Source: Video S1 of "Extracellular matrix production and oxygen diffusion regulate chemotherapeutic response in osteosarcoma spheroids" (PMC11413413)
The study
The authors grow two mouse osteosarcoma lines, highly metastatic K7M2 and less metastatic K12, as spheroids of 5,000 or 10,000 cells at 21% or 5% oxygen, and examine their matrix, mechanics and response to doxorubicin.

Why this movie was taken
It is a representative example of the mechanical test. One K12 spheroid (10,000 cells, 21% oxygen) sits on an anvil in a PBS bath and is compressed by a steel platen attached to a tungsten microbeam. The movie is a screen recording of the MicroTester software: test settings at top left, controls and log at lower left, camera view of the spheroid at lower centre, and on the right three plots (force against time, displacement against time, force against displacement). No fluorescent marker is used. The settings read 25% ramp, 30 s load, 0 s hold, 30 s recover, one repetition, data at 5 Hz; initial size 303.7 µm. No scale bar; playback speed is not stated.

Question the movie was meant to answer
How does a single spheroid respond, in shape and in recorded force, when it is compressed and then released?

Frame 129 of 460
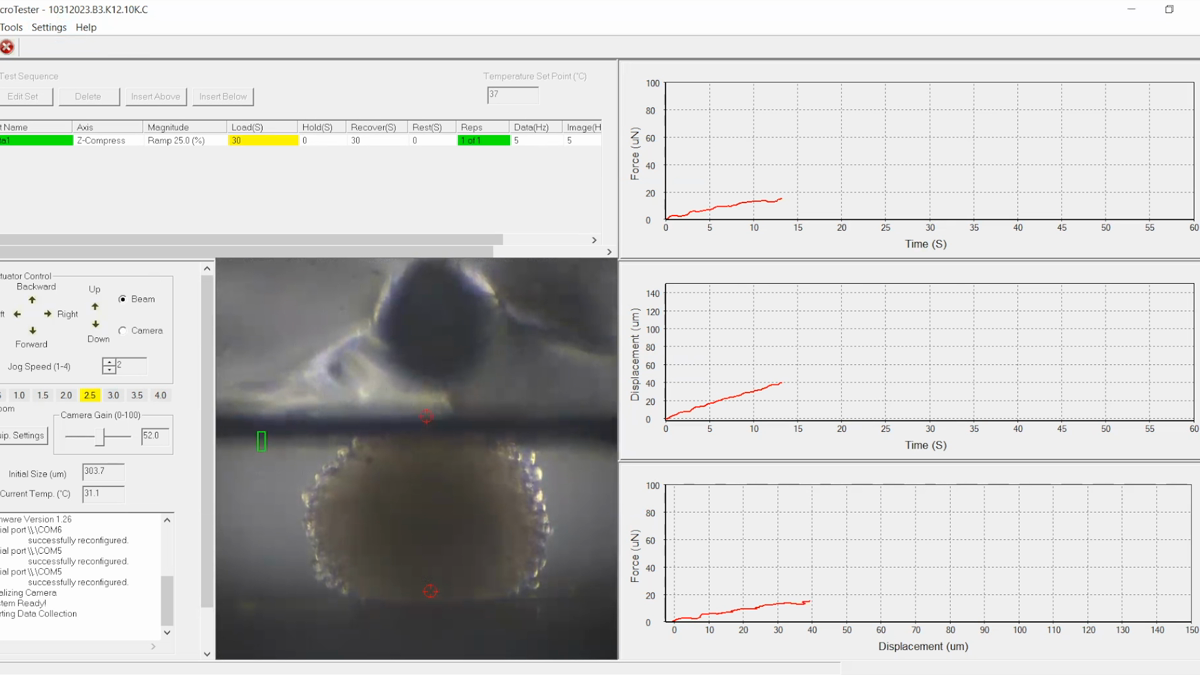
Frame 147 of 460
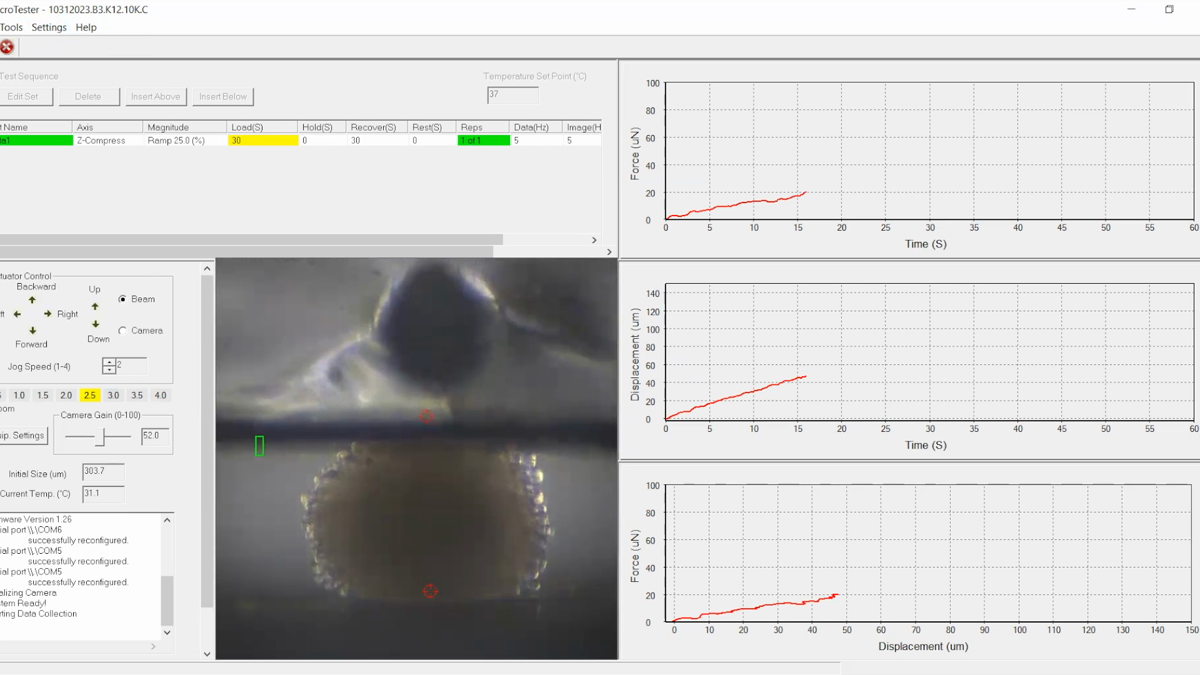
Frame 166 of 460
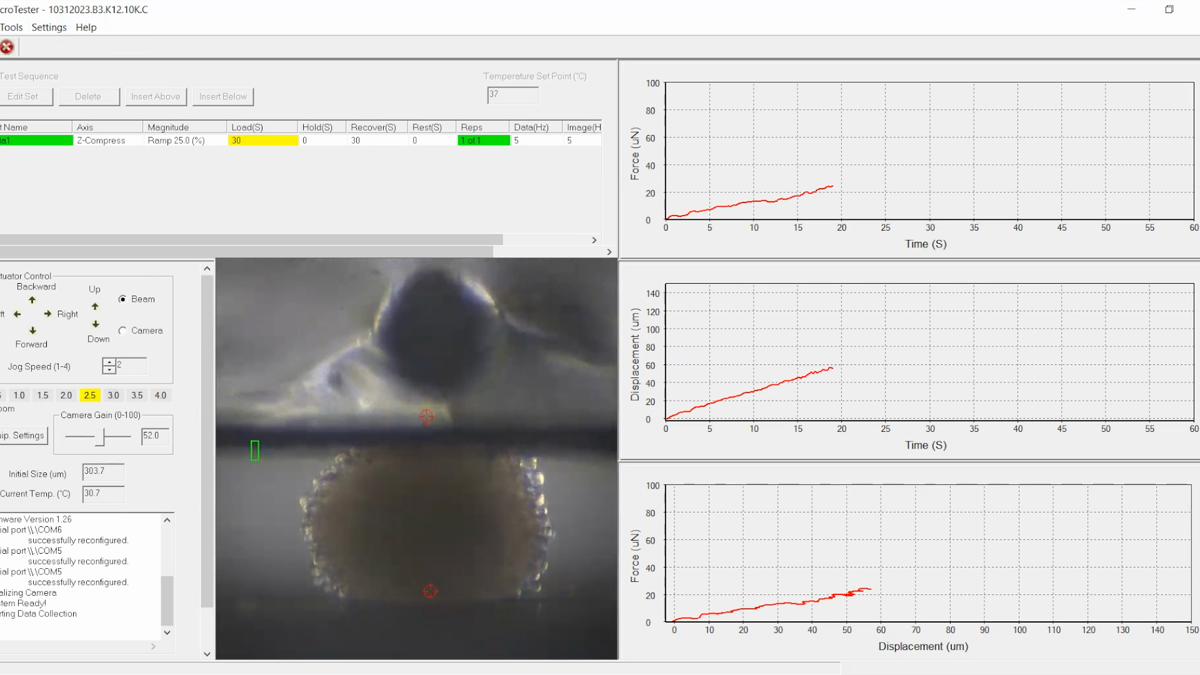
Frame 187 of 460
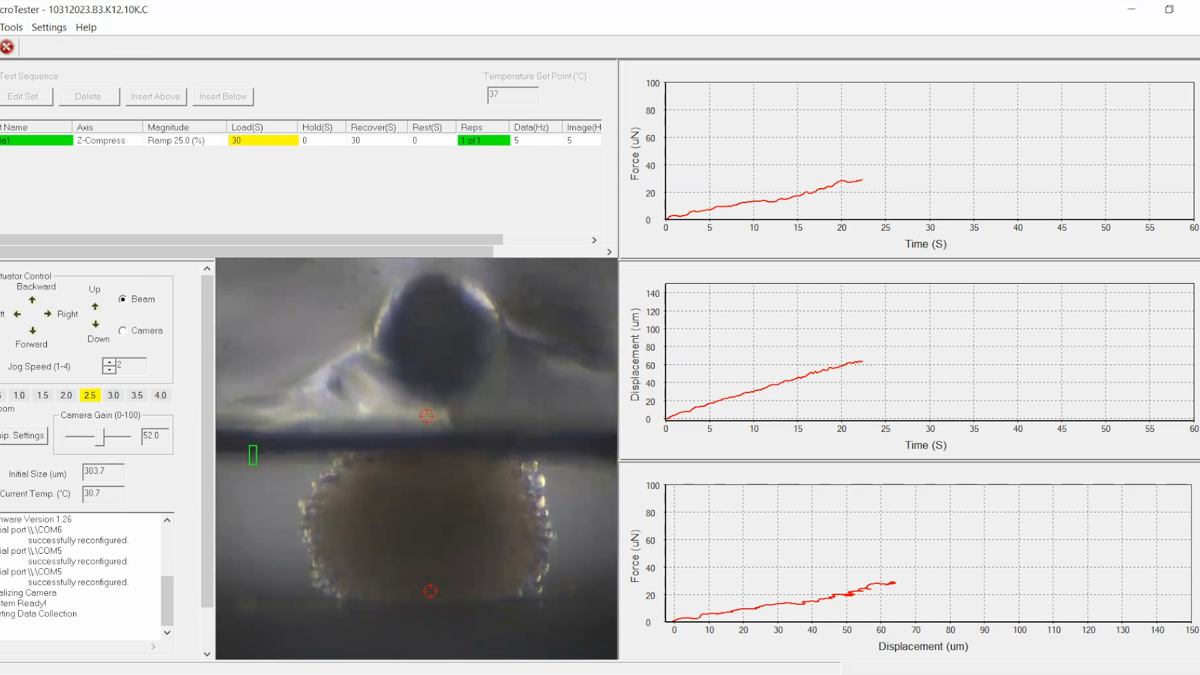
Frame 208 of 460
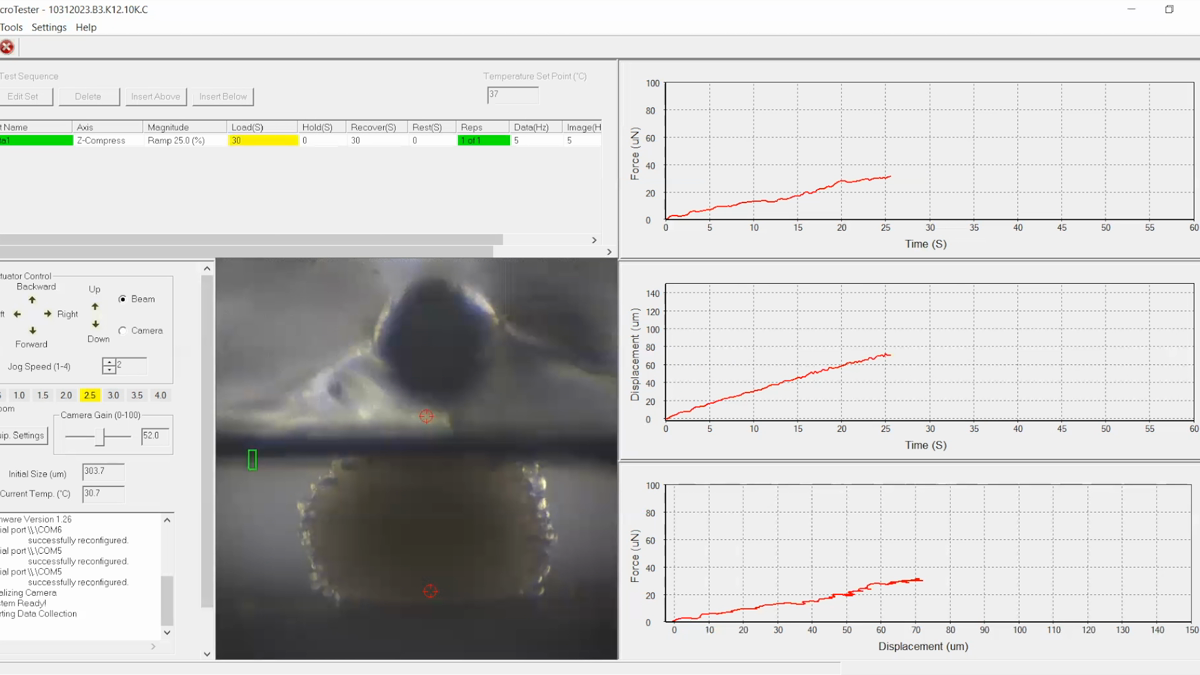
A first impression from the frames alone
The force tracker slides along the platen edge during loading and never returns to its starting point. Seen: the template should only move up and down with the platen. Instead it also creeps sideways along the edge, away from the spheroid. Most of the slide falls between about frames 116 and 181, reaches roughly two template widths, steps partly back by frame 187, and still leaves more than one template width at the end. The attachment above the platen shows no matching sideways shift. The slide overlaps the steeper force stretch at about 13-20 s, and the partial return overlaps the stall near 28-29 µN. Inference: on a nearly featureless edge, sideways position is poorly constrained. If the edge is tilted or unevenly lit, sideways slip becomes a vertical error and hence a false force. This could explain the steps, backtracking and passing stiffening that the notes considered as tissue behaviour. It does not by itself explain the final offset: the template is already displaced before the peak, and one fixed tilt may not give both a high loading force and a negative end.

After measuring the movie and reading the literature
Force tracker slips sideways; force mostly unaffected
In this one recording of a tumour spheroid being squeezed, the software box that follows the press slides about 30 micrometres sideways along a featureless edge, but following textured parts of the press instead gives nearly the same force curve over time, with the passing stiffening weaker but still present.

The instrument infers the force on a spheroid from how far a thin beam bends, and it learns the beam tip's position from a small green template on the platen edge. The first reader saw that template creep sideways. In the one test recorded, it does. It moves 18 px left by frame 181, nearly two box widths or 31 µm, steps back 2 px by frame 187, and ends 12 px (21 µm) from where it began. Three of three textured patches on the attachment and beam stay within 0.6 px sideways, so the platen did not shift.

The likely cause is ordinary. Grey level varies by 0.12 along the edge and 21 across it, so sideways position is hardly measured. Twelve of twelve narrow templates I placed on bare edge wandered by at least 10 px; two wider ones still wandered by 9 and 11 px. The software's own algorithm was not seen.

Does this make false force? Beam length is not published and no empty cycle exists, so the answer rests on an inferred stiffness of 0.476 µN/µm; the short-scale relation of force to height error suggests 0.58. The plotted displacement is the template's height, so height errors do enter the force. Re-tracking with three textured features changes force by at most 1.7 µN. The rise at 13-20 s stays steep (1.91 to about 1.77 µN/s) and the stall stays (0.65 to 0.61-0.63). With the attachment, the drop near 30 s and the negative end persist. Explaining the extra rise would need about 10 µm of height error; the change seen is about 1.4 µm. Beside the software box, three of three templates barely couple slip to height.

Some results go the other way. On the far right edge, two of twelve templates turned slip into errors of 1.3 and 2.3 px, so the reader's mechanism can operate elsewhere on this edge. The box's own 1.4 µm bias is unexplained. Against displacement, the 13-20 s slope falls from 0.675 to 0.58 µN/µm, or 0.53-0.56 with edge strips, so the passing stiffening is exaggerated, perhaps by more than half.

The backtracking is a tracker effect: plotted displacement backs up 8 µm during loading, the textured features at most 0.2 µm. Most small force steps remain after correction and are unexplained. Tissue and actuator causes for the surviving features cannot be separated.

The paper shows only a still and moduli and does not discuss tracking. The nearest method opened, PMC5699838, also replaces its template at each step but runs an empty control. This is an instrument artefact with limited consequence.

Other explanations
1. Sideways slip becomes false force and makes the steep stretch and stall (reader's idea): 10%; that it contributes some of the passing stiffening: 35%. For: overlap in time, the height bias that appears during the slide, and 2 of 12 templates showing strong coupling. Against: the bias is worth 0.7 µN, while the extra rise at 13-20 s is about 4.8 µN and needs about 10 µm of error. Fast sideways motion and force do not correlate (r -0.07 to -0.22, shift-test p 0.27-0.77); rate against rate is inside its null.
2. Vertical tracker jitter makes the displacement backtracking and part of the small steps: 80%. For: plotted displacement backs up 8.0 µm in total during loading, against 0.0, 0.09 and 0.19 µm for 3 of 3 textured trackers. Fast force and height error correlate at r -0.49, 0 of 500 shifts as strong. Against: correction lowers fine force roughness only from 0.63 to 0.52 µN, and total force decreases do not shrink (9.7 to 11.3 µN), so most steps are unexplained.
3. Platen really moved sideways: under 2% (3 of 3 patches steady).
4. Slight platen tilt between edge and attachment: 35%. Edge strips differ from the attachment by up to 2 px; blur and compression limit this.
5. The surviving steep stretch and stall are tissue or uneven actuator motion: not separable here, because base position is not shown.

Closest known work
Nearest: PMC5699838 (opened, passages), spheroid stiffness with microtweezers. Same: force from image-matched cantilever tips, with the target image replaced at each step. Differs: a 50x50 px tile holding the edge of a cantilever tip, and an empty control run for each measurement; no sideways slip mentioned in the passages read.
PMC6479902 (opened, passages): same approach on zebrafish embryos, 50x50 px tile.
PMC6651041 (opened, passages): vision-based displacement on a cantilever beam; says small frame-to-frame errors accumulate into drift. Same broad kind of fault, different system.
Eight searches found no paper on this slip in this instrument. What is left as new is only a worked example in one recording; the aperture problem is established knowledge.

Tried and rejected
- First green-box script failed on a box-free frame; fixed.
- Gradient edge finding failed at the box and in blurred frames (residuals up to 3 px); only clean frames used for tilt.
- Estimating k from a straight base motion failed: the fit always preferred infinite k.
- My earlier statement that a wide template largely did not wander was too strong: listed frames agreed, but the full tracks wander by 9 and 11 px. Withdrawn.
- Whole-trace correlation of height error with slip (r 0.46) is not used as evidence of cause, because both are slow trends; with slow trends removed r was -0.09, -0.03 and 0.09.
- A stiff beam (2.4 µN/µm) would remove the stiffening but doubles fine force roughness.

